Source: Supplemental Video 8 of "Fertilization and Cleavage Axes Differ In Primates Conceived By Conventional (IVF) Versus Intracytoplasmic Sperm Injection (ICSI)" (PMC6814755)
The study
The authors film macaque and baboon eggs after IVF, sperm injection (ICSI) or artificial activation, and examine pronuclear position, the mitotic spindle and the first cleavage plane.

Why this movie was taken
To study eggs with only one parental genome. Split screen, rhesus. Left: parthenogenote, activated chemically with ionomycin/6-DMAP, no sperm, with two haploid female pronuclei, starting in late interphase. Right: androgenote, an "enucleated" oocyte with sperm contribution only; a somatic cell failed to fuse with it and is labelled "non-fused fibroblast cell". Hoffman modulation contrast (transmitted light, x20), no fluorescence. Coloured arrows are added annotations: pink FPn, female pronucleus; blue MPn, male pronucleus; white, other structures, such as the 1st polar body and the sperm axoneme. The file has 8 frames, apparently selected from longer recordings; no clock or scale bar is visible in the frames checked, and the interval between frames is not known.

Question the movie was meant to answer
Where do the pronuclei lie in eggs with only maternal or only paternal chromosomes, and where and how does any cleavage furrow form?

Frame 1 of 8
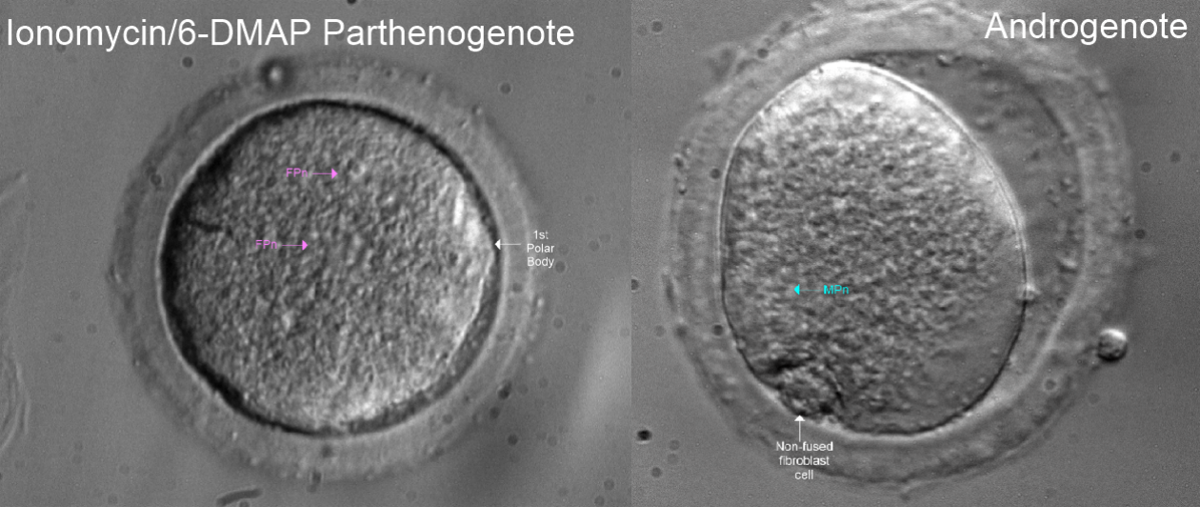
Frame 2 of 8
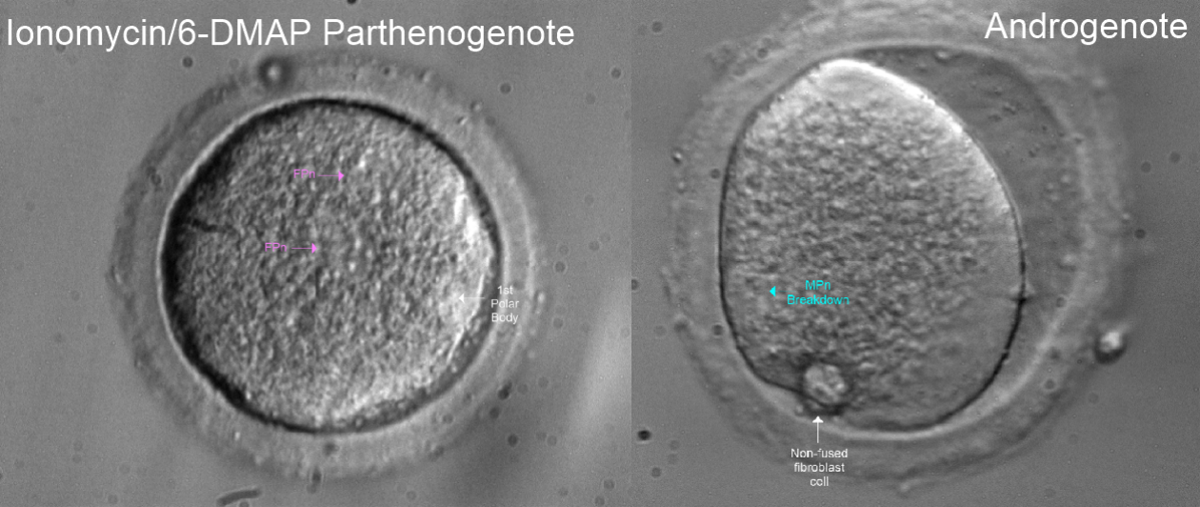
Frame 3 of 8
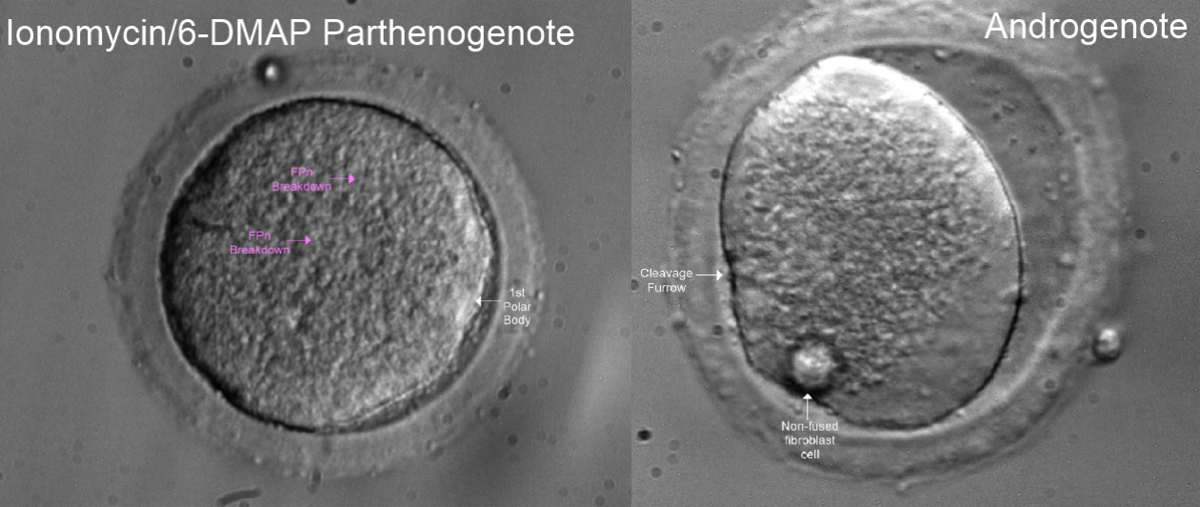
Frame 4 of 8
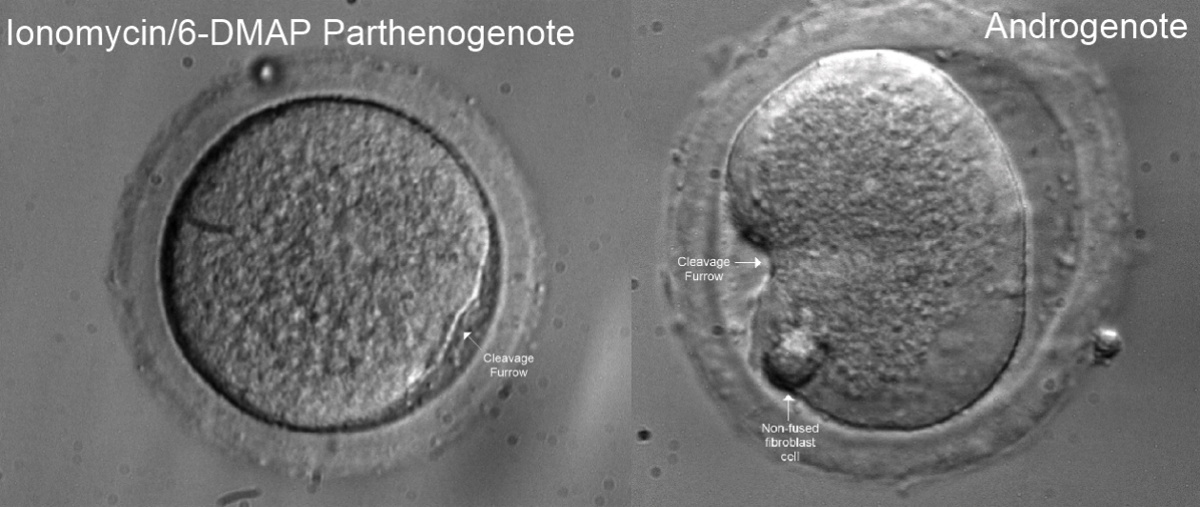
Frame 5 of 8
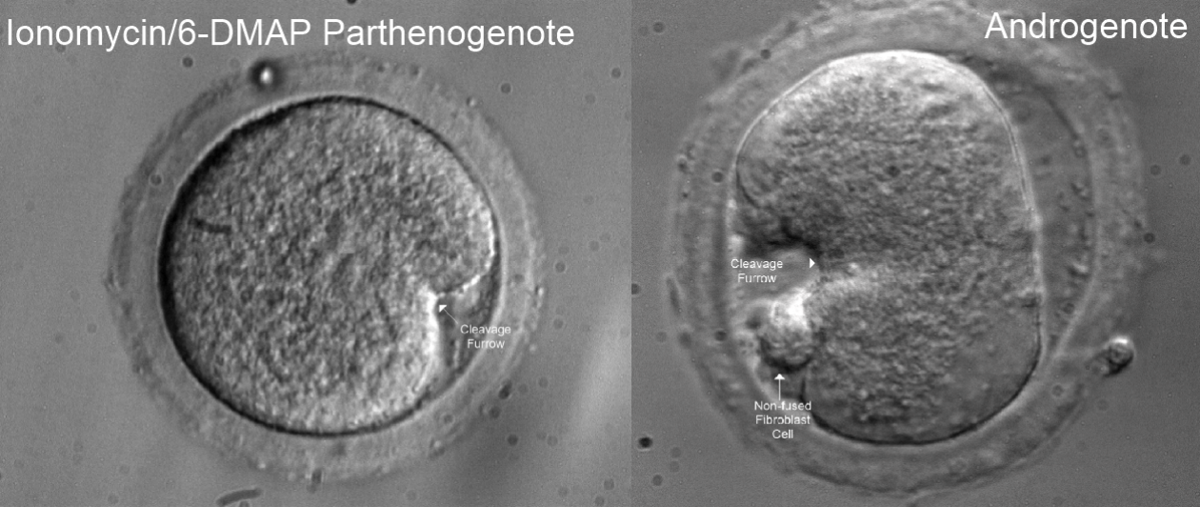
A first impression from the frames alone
The centriole-free egg furrows first near its polar body, far from the marked pronuclei. Both pronuclei break down more than half an egg diameter from where the furrow appears in frame 4, although the outer one lay closer to other cortex. The furrow instead appears close to where the first polar body was last marked. That cortex is flattened and bright from the start. In mammalian oocytes the cortex over the meiotic spindle carries an actomyosin-rich cap, and 6-DMAP typically blocks second polar body extrusion. A guess is that leftover meiotic cortex stays more contractile and responds first to a weak or distant spindle signal. Contact with the polar body or movement of the spindle are alternatives.

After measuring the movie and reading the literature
Sperm-free monkey egg furrows beside its polar body
One monkey egg activated without sperm began dividing at the surface beside its polar body, about half an egg width from where its nuclei had dissolved; the source paper already describes this, and the movie cannot show why.

A macaque egg activated without sperm must place its first division furrow without the sperm's centrioles. In the one such egg filmed here, two female pronuclei dissolve in the upper and central cytoplasm, and a single indentation then appears on the lower-right surface.

What cannot be tested comes first. The proposed cause, contractile cortex left over from meiosis, needs actin, myosin or RhoA images and a marked meiotic site in many eggs. None exists here, and no spindle can be seen.

The description itself holds, in 1 of 1 parthenogenote. The background does not drift. An edge trace puts the frame 4 dent at 21 degrees on the rim; the last polar-body arrow is at about 12 degrees, 0.10 egg diameters away. A cruder profile had placed the dent at 45 degrees. The pronuclear marks are 0.53 and 0.51 diameters from the furrow tip, 0.47-0.51 if the nuclei lie beyond the arrow tips, so 'more than half' is borderline. The polar body is hardly visible and its arrow moves. The 'bright' cortex is side-lighting. The flattening is real but broad and does not pick out the furrow site.

Sperm-injected eggs give a mixed contrast. In 2 of 4 the furrow starts near the pronuclei and far from the polar body; Video 5 is intermediate, and Video 7 has two marked start sites, one beside the polar body.

The furrow is far from the pronuclei but its plane is not. The frame 6 line passes within 0.04 diameters of the upper pronuclear site and 0.09 of the pair's midpoint, though 0.2 from the lower. A central spindle setting the plane would explain that. It does not explain why the far end leads, 0.59 diameters from the midpoint against 0.33 for the near end. Meiotic cortex, slack around the polar body or coincidence could. Mouse eggs in meiosis II carry an actin cap and myosin ring, but I found nothing showing it lasts to first cleavage.

The paper already reports the observation. Its Video 8 legend says the furrow begins near the first polar body with pronuclei distal to it; Fig. S5 shows this egg; the Discussion says parthenogenote furrows arise mostly from the polar-body region, sometimes at random. Table 2 pools those start sites, and its furrow angles in five eggs match random planes: three within 30 degrees, half expected. The paper calls the signals unknown.

Verdict: real in one egg and already reported; the mechanism is an untested guess.

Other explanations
These mostly address which end leads, so they can add to the explanation above.
1. Leftover meiotic actomyosin cortex responds first (first reader's guess; about 15%). Not tested: needs actin, myosin or RhoA imaging and a marked meiosis II site. Against: the polar body drifts, so it marks that site poorly; no evidence found that the cap lasts to first mitosis; paper calls the signals unknown. For: furrow 0.10 D from the last polar-body mark; paper says furrows arise 'mostly' near the polar body; mouse MII eggs carry an actin cap and myosin II ring.
2. Coincidence (about 30%). For: one selected egg; a random rim site lies within 10 deg of a mark about 6% of the time and within 30 deg about 17%; the paper's furrow angles (3/5 within 30 deg, 2/5 at 31-60) match random planes (expected 50/37/13%; P of 3 or more = 0.5). Against: paper's 'mostly', but Table 2 gives no separate count.
3. Local slack or contact with the polar body (about 15%). For: pre-existing gap. Against: gap is broad, its deepest point not fixed at the furrow site.
4. Spindle moved beside the furrow (about 5%). Not excluded; paper's spindles are central.
5. Drift or annotation artefact (below 5% for the furrow site); the brightness is an optical artefact.

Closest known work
Nearest: PMC6814755 (source, opened): same egg and same statement; adds n = 5. Nothing in the observation is left as new; only the distances and the near-end/far-end comparison are additions, in one egg.
PMC3179692 (opened as passages): mouse MII eggs; chromosomes induce a cortical actin cap and myosin II ring; the meiotic midzone furrows locally, the zygote's mitotic midzone bilaterally. Supports that the cap exists, in mouse meiosis; in the passages read, nothing on it steering first cleavage.
PMC11741683 (opened as passages): mouse first cleavage follows the shorter egg diameter better than the animal-vegetal axis. About plane orientation, not which end leads.
PMC7349700, PMC12013513 (search abstracts only): one-sided furrows in Dictyostelium and C. elegans, a known kind.
PMC13221487 (search abstract only): human cleavage plane, pronuclear and polar axes; no furrow start in the abstract.

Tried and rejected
Spindle search by band-pass and local variance in frames 3-6 found none; the map was saturated inside the egg and had no positive control, so this absence does not count. The first rim-gap profile peaked at 45 deg in frame 4 and failed in frame 5; replaced by an edge trace that finds the obvious frame 5 furrow (16.5 deg) as its positive control. Cortical brightness as a sign of special cortex: rejected as Hoffman shading. Seven literature searches found no lasting meiotic cap steering first cleavage; my first draft miscounted them as eight.

